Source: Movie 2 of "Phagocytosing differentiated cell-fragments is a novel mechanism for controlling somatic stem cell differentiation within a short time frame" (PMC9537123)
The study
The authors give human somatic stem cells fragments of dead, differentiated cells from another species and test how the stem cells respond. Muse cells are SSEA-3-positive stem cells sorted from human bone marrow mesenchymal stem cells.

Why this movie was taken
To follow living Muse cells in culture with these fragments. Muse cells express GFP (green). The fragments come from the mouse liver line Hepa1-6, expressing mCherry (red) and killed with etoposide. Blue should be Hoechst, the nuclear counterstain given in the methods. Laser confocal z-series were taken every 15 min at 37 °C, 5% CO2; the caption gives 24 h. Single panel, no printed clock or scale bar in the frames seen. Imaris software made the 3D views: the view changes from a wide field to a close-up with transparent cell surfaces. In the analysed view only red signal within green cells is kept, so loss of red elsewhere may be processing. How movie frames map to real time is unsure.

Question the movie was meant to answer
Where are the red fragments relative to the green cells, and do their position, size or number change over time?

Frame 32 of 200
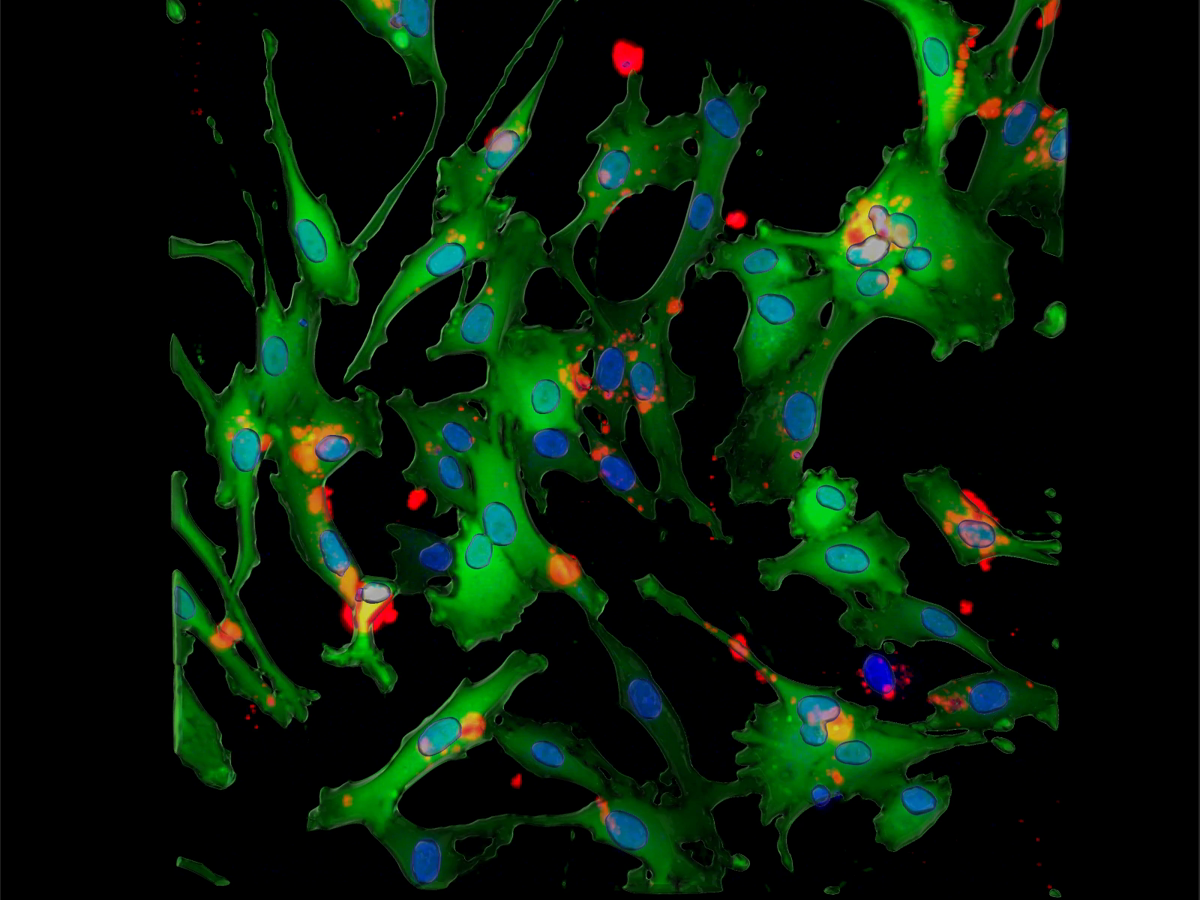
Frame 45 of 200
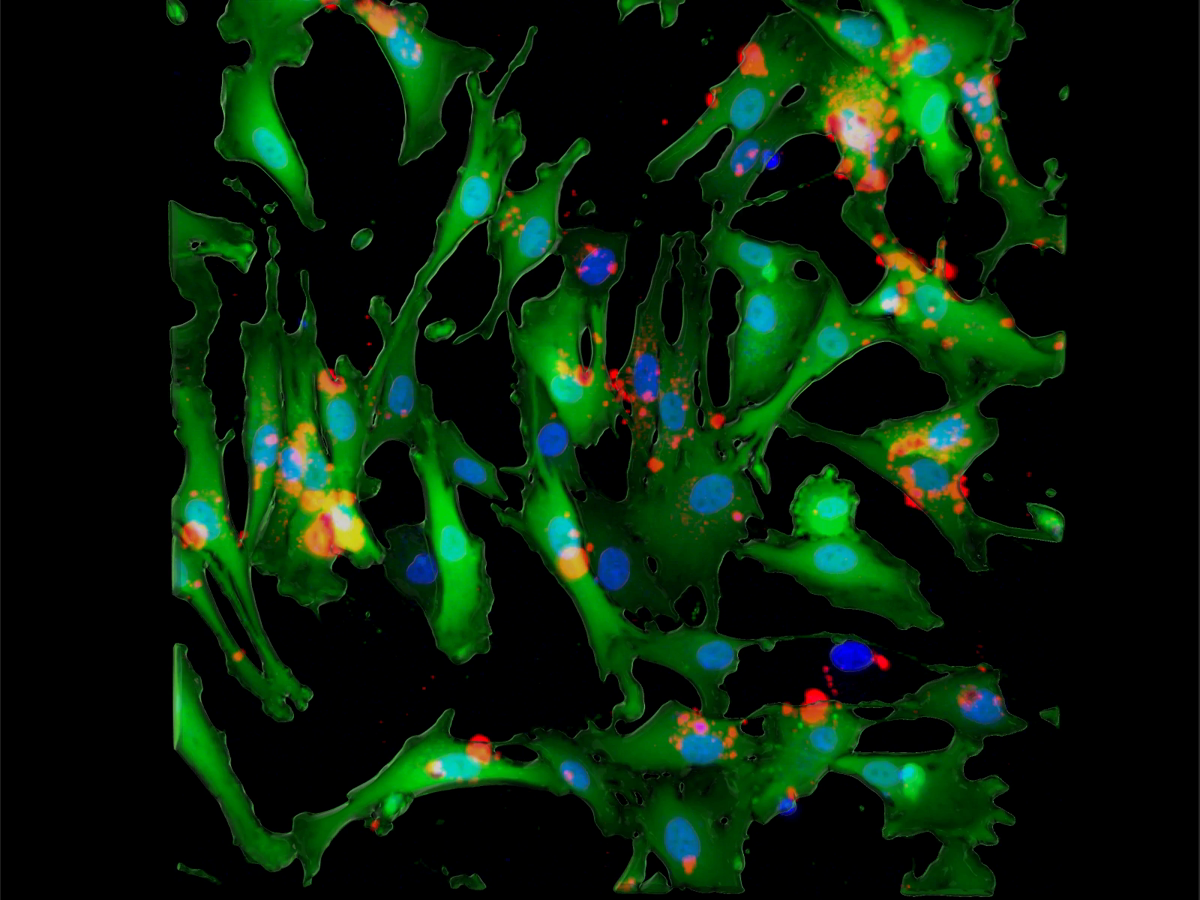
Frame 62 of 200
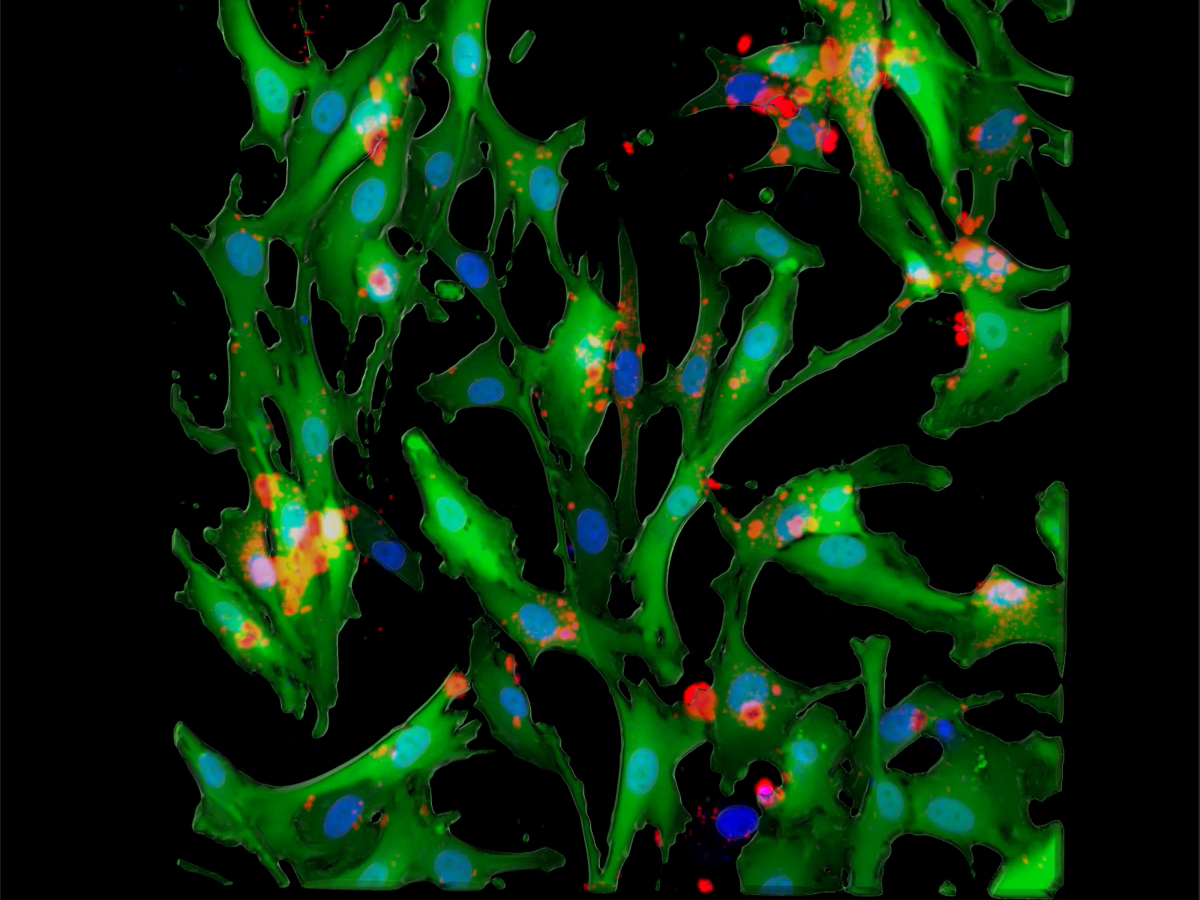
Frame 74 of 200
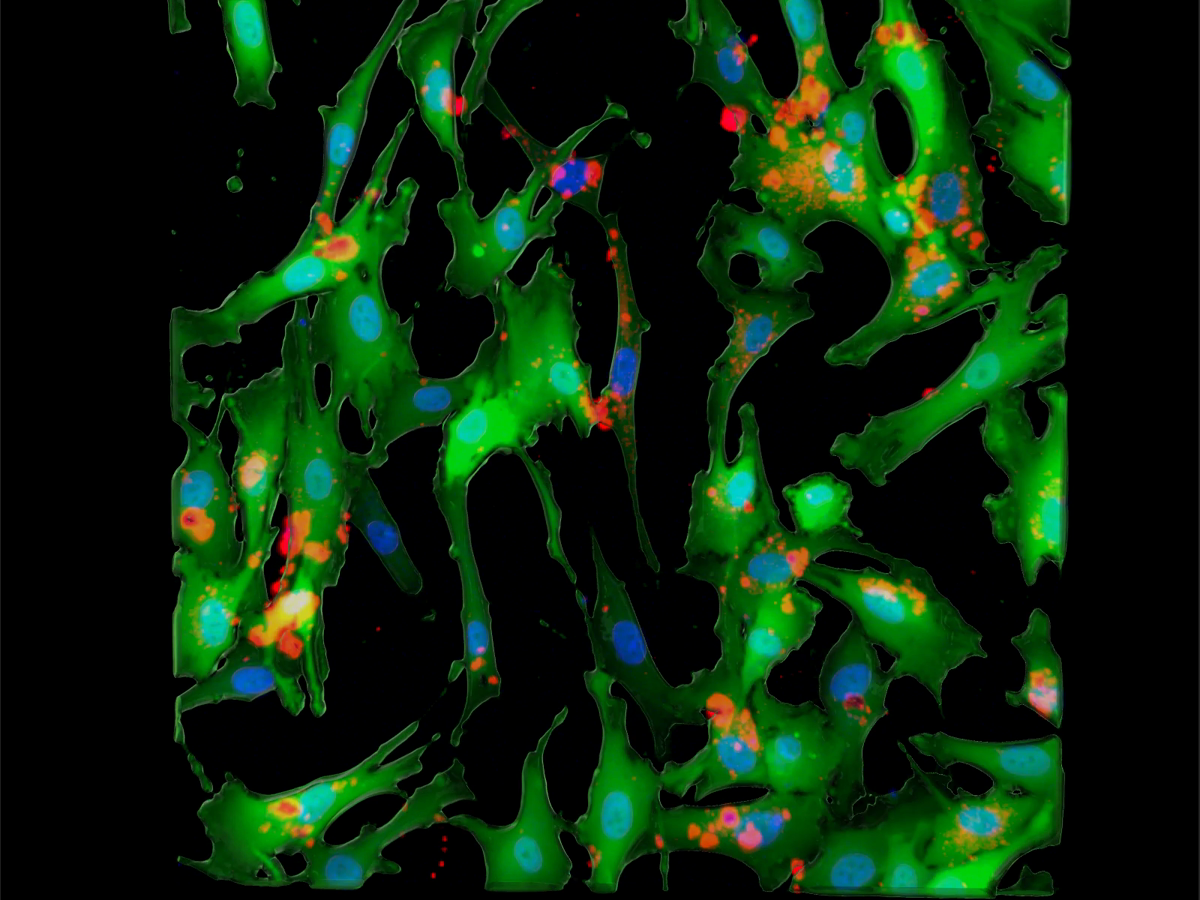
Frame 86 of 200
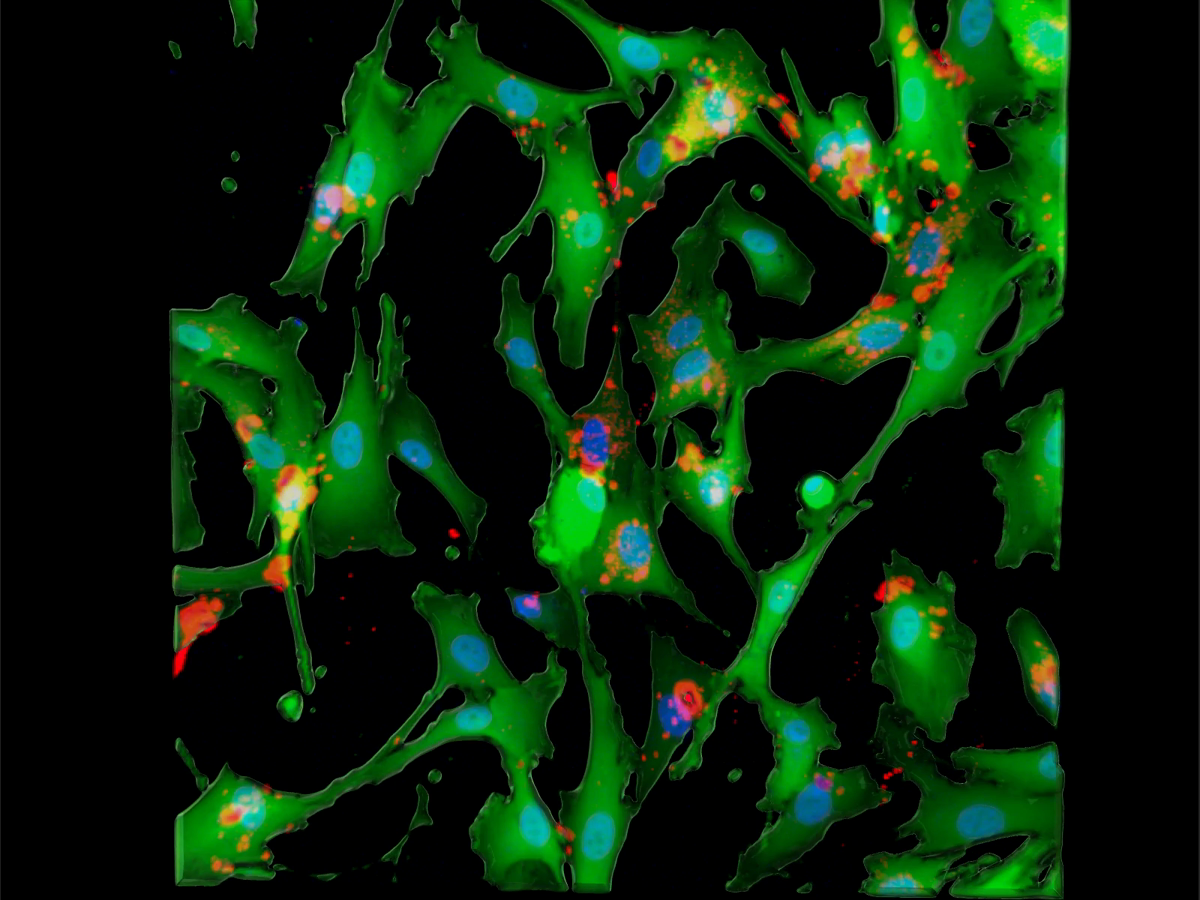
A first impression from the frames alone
One trackable cell's cargo turns from coarse beads into a fine granular cloud, yet stays bright. Seen: around frames 29-45 the dim cells carry separate coarse mCherry beads near the nucleus. By frames 57-63 the likely same cell has finer puncta along its process, and by frames 97-103 a cloud of much smaller grains that is still clearly visible. Known: phagolysosomes in professional phagocytes can divide and shed small vesicles, and mCherry tolerates acid. Inference: this cell may divide its cargo without quickly destroying the protein, a slow processing mode that would suit a cell that reuses cargo. Its neighbour entered the group later and has denser masses, so grain size might report cargo age. The cell was repeatedly touched by debris-bearing neighbours, so fresh uptake of small pieces is an alternative.

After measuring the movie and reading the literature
Swallowed dead-cell pieces become fine grains
One human stem cell, followed for about 18 hours, came to hold many fine red grains while coarse lumps of dead mouse cell came and went at its contacts with neighbours; the paper already reports the lump-to-grain change from this movie and cell group, and the images here do not show that the grains were cut from the lumps.

Two limits come first. A budget without cell borders went against simple break-up of the lumps, and fission itself cannot be tested in this rendered movie.

Human Muse stem cells were given red fragments of dead mouse liver cells. The first reader proposed that one GFP-dim cell turned coarse beads into a fine, lasting cloud by dividing its own cargo.

The cell can be followed: one nucleus links through every distinct image from frame 24 to 101, about 16 h, and a second tracker held it from frame 30. In its own territory the coarse share of red fell from about 85% at frames 25-26 to 27% at frame 41, and fine spots rose from 6-15 to about 40. So the cell did come to hold many more fine grains, but mostly before frame 45, well ahead of the final cloud.

The cause is not shown. Within a fixed circle round the same nucleus, coarse red stayed near 170-230k while fine red doubled and total red rose by more than half. Lumps had therefore largely moved out of this cell's territory, and material was added. Part of the first lump goes back to a bright neighbour at frames 30-34; another arrives at 74-79; coarse material lies with a different cell by 96-98. Coarse signal rises and falls with these contacts. 'Stays bright' is weak: fine signal ends about 40% below its plateau.

Nor does the full pattern appear in most cells. Of 7 long automatic tracks starting with coarse cargo, coarse share fell in 4 and only 2 also gained fine spots; with shorter tracks, 7 of 17 and 2 of 17. Movie 4 shows a similar change in one cell by eye. The annexin V control looks lumpier by eye, but could not be measured per cell, and its whole-field measure fell as in Movie 2.

My best account, about 55%, is mixed: some local break-up, some arriving material, and lumps moving at contacts. Vesicles, slow destruction and true transfer are untested.

The source paper already reports large fragments dispersing into smaller particles, citing Movie 2, and Fig. 1N shows this cell cluster to 9 h. It also argues that low lysosomal activity spares cargo. Phagosome break-up and passing of cargo are known elsewhere. What remains is possible lump movement between Muse cells, checked in one cell, with overlap not excluded.

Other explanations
1) Break-up inside a closed cell, as the first reader inferred (10%). For: fine up and coarse down inside the assigned region. Against: border-free coarse signal steady; visible lump movements.
2) Fine grains mainly acquired from outside or neighbours, with lumps merely coming and going (25%). For: local red rises by more than half over frames 25-45; repeated contacts; loose red bits nearby. Against: no comparable fine source is seen beside the cell. Cells moving into the circle also add red, so a check cannot separate this from migration.
3) Border assignment, overlap, display or focus as the main cause (10%). For: projection, nearest-nucleus borders. Against: grains are visible by eye in this cell and the reference body is stable early.
4) Different cells early and late: rejected.

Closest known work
PMC9537123, the source (opened): same result, same movie, same cells; lacks per-cell measurement, later hours and lump movement between cells. It is the nearest known paper.
PMC10820749 (opened): zebrafish Müller glia split cargo, wrestle over it and pass it to neighbours; same kind of hand-off by non-professional phagocytes, different cells, in vivo. Nearest for the left-over part.
PMC6677802 (opened): tubulation of a C. elegans polar-body phagosome into small vesicles; direct evidence of the break-up that is only inferred here.
PMC11581207 and PMC7984381 (search openings only): phagolysosome breakdown and phagosome fission, background.
Left as new: only lump movement between Muse cells, in one cell's history, not proven to be transfer.

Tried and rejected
Cell swap: rejected. Early display drift: rejected. Local conservation of red during 'break-up': failed, so my earlier reliance on a flat total is withdrawn. General coarse-to-fine change in Movie 2: not supported by the automatic tracks (2 of 7 or 2 of 17 show both changes). Annexin V contrast: whole-field measure fails, per-cell test not runnable. Median blob diameter: not monotonic. Grain size as cargo age: rejected. The first run of the Movie 6 per-cell test ended in an error and was rerun.

